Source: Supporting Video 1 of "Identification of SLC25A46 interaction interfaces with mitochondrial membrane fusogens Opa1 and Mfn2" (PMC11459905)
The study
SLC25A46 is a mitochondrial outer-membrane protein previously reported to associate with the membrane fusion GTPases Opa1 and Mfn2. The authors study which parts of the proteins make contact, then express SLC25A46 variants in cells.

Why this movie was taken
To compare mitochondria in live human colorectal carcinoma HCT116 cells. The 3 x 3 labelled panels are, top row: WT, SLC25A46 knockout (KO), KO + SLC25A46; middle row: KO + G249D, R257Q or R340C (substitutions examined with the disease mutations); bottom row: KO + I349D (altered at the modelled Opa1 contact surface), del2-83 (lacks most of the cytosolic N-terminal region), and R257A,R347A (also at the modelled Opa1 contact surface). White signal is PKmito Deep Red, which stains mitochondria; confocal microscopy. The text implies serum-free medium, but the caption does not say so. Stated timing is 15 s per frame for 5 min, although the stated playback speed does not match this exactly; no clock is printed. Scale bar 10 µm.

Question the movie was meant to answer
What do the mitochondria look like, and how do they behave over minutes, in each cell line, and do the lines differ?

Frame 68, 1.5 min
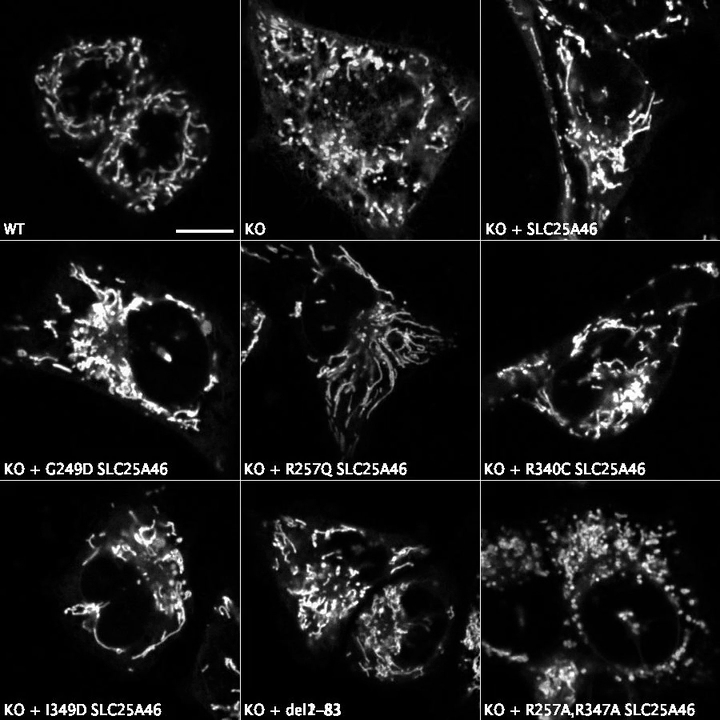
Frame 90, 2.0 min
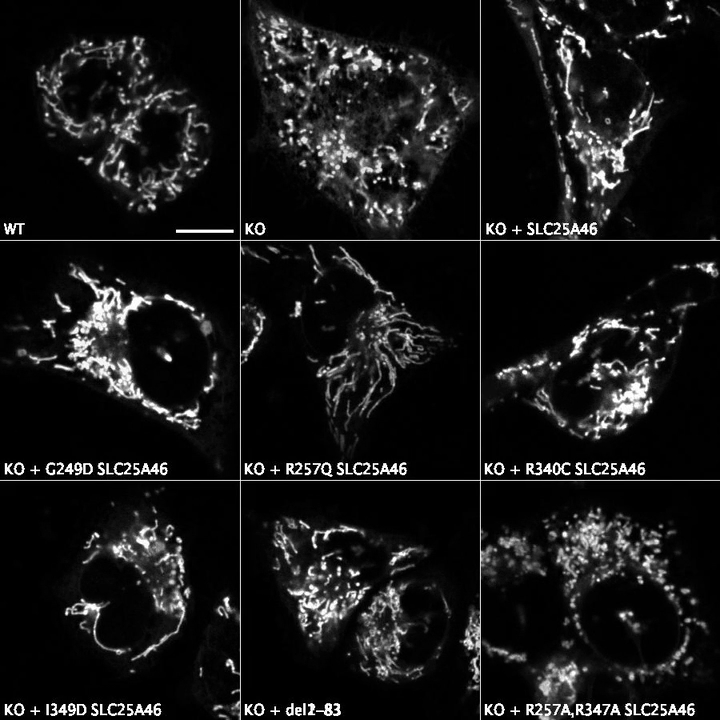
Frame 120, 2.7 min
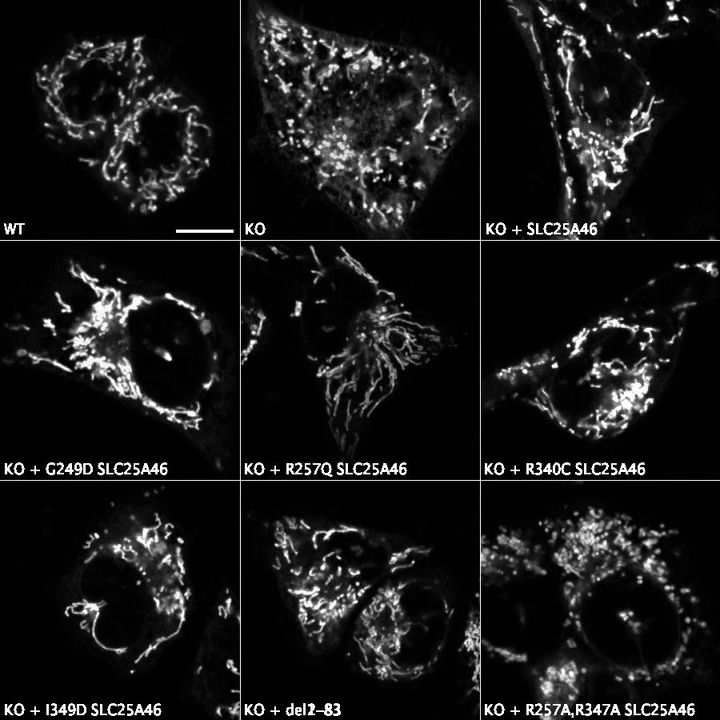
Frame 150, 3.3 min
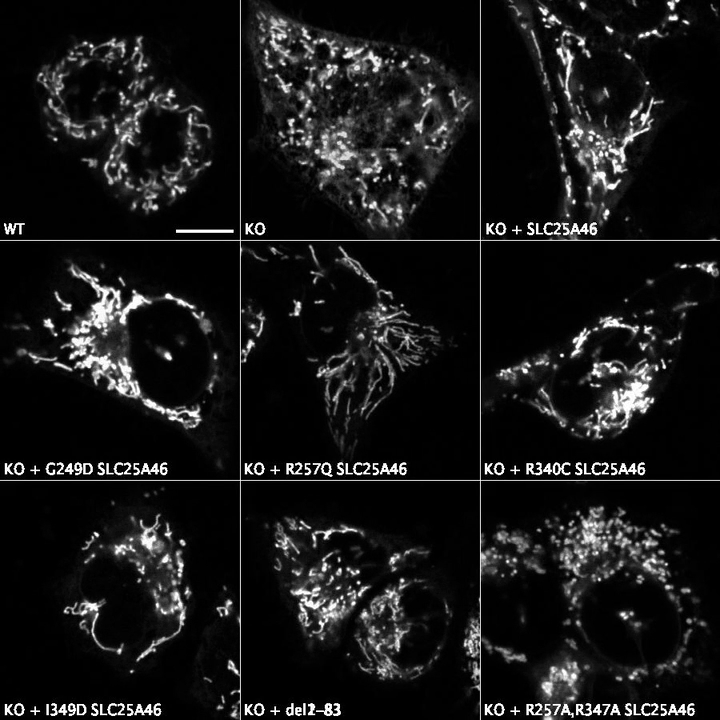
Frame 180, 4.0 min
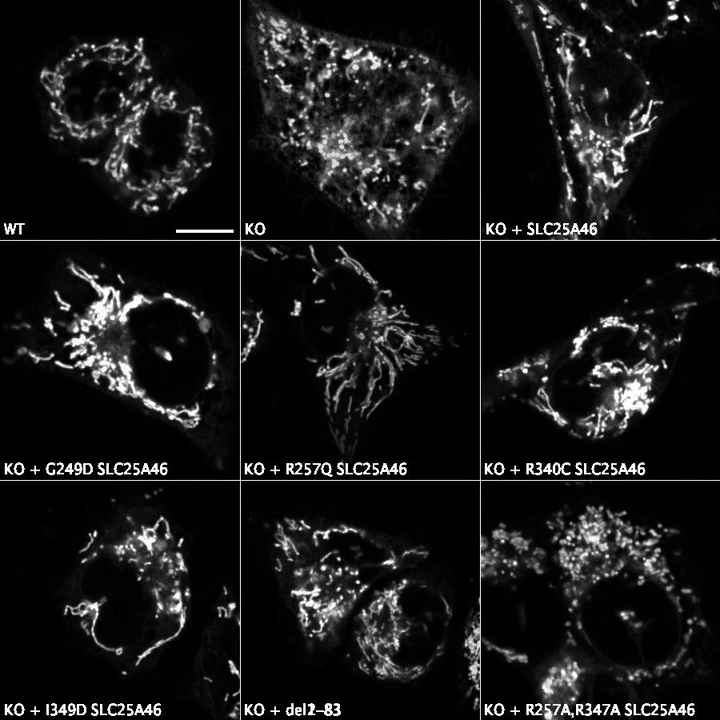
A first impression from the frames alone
Perinuclear mitochondria break into round bodies while peripheral tubules in the same cell stay long. Seen: between about 1.5 and 2.7 min the connected network beneath the nucleus becomes separate short, round bodies and does not recover. The long oblique tubule and the straight strands along the cell edge persist. Inference: a uniform stress or global Drp1 activation should affect both pools, so perinuclear mitochondria may be more fragile. They may be more depolarised, more exposed to ER or calcium, or differ in local SLC25A46 level. The rescued cell, rather than the KO, shows the clearest change of form. Overexpressed SLC25A46 could make the network sensitive to light or medium stress. Focus tilt of the perinuclear region remains possible.

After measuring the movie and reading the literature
Mitochondrial network beneath one nucleus breaks up
In one filmed cell, part of a connected mesh of mitochondria beside the nucleus comes apart within minutes, but the proposed contrast with spared outer mitochondria mostly fails, because some of those belong to a separate strip of cell and others in the same cell come apart or fade too.

Mitochondria normally split and join over minutes. The first reader proposed that, in a knockout cell given back SLC25A46, the network beneath the nucleus breaks into round bodies while outer tubules are spared, and that perinuclear mitochondria may be fragile. The tests this needs most, a z-stack and channels for fission, calcium, potential or SLC25A46 level, do not exist here. Everything rests on 1 of 1 cell.

What is seen: part of the mesh beneath the nucleus loses connection. The file has 31 distinct images, one per 10 s by the Methods. Connected length in the core about halves at all seven thresholds (ratio 0.43-0.55), with a step at 2.2-2.3 min and no recovery. Core mitochondria stay as bright (177-181) and sharp across that step. Yet blur or dimming can mimic the measure, panel sharpness slowly falls, and core background rises from 25.6 to 38.1. Fission is therefore inferred.

What fails: round bodies were there in the first image, and their share rises little. An adjacent perinuclear clump keeps its branches. The oblique tubule outlasts the core step but then dims abruptly. The edge strands lie in a strip separated from the cell by a dark gap at 12 of 13 rows, so they are probably a neighbour or its process. Same-cell edge tubules at the right also disconnect, somewhat earlier than the core, though the pieces stay tubular. The neighbour's mitochondria shorten later.

Results against my own reading: the left strip and the oblique tubule's length show little loss, so there is no field-wide wave, and mesh size does not predict loss (rho -0.12, n=39). The core drop is also unusual: in non-overlapping windows halving occurs in 1 of 39, that one in this panel. With overlapping windows, KO also halves (4 of 6), so lines cannot be ranked.

I favour ordinary unsynchronised fission plus slow focus loss (0.5), then mainly focus (0.2), then local actin-linked fragmentation as known in HeLa cells (0.15). Perinuclear fragility and SLC25A46-dependent stress are about 0.05 each. Transfection had no marker, so even expression in this cell is unknown.

The source paper scores static classes, with no time course or zones in its text or supplement; Supporting Figs 1-5 show no cells. Low interest.

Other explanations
1) Mainly focus or z-movement. For: panel sharpness declines, core background rises 25.6 to 38.1, oblique tubule dims late, blur and dimming mimic the metric. Against: brightness and sharpness of core mitochondria are held across the step, and breaks are visible. About 0.2.
2) Local transient fragmentation of a sub-population, as in actin cycling (PMC5056443). For: regional, over minutes, other tubules stay tubular, zones change at different times. Against: no recovery in the ~2.7 min left (published actin phase 3-5 min, so not decisive); no actin channel. About 0.15.
3) Intrinsic fragility of perinuclear mitochondria (depolarisation, ER/calcium, local SLC25A46). For: core falls most in its cell at high thresholds. Against: adjacent perinuclear clump keeps its branches, right-edge tubules disconnect at least as early, one named comparator is outside the cell. About 0.05; cause untested.
4) Light or medium stress worsened by overexpressed SLC25A46. For: live imaging solution and repeated light; only KO+SLC25A46 has a halving in non-overlapping windows (1/5). Against: overlapping windows also halve in KO (4/6); transient transfection without marker; bulk blot not above WT; PK Mito Deep Red reported as low phototoxicity. About 0.05. Remaining 0.05 other.

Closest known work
Nearest: PMC5056443 (opened). HeLa; actin gathers on a sub-population, causing local Drp1-dependent fragmentation over 3-5 min while others stay tubular, then re-fusion. Same: regional loss of connection in minutes within one cell. Differs: there actin, Drp1 and recovery were shown. Left as new here: only that a similar regional change is seen in one HCT116 KO+SLC25A46 cell, without mechanism.
PMC10052876 (opened): SLC25A46 foci at virtually all fission and fusion sites in fibroblasts; KO fragmented. No zone comparison in the passages read.
PMC5009808 (passages): SLC25A46 loss gives hyperfusion; no zonal minutes-scale result in the passages.
PMC3359327 (passages): fission and fusion counted up to 285 s in HeLa and MEF; ordinary remodelling on this time scale.
PMC8161535 (passages): PK Mito dyes, low phototoxicity; heavy light makes mitochondria swell and round. PMC11853634 (passages): light-caused pearl-necklace form, fibroblast-specific.
PMC8301041, PMC13486221 (search openings only): perinuclear-peripheral differences in protein content and fission subtype.

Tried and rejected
My first-draft claims that the loss was field-wide and that the largest mesh simply loses most: three other regions changed little, timing differed, and size did not predict loss. The first 'lower clump' box is invalid because it catches the panel label at y223-234 and cuts the clump; replaced by a clean box in a check. Ranking of cell lines: counts depend on window placing. Nucleus and cytosol haze as a depolarisation test: nuclear box caught mitochondria, cytosol boxes sat at 0-8 grey levels, so uninformative. Splice or sudden refocus: consecutive-image correlation steady at 0.92-0.95 in core and 0.954-0.972 in panel. Blur and dimming controls show that the length metric is not focus-proof.

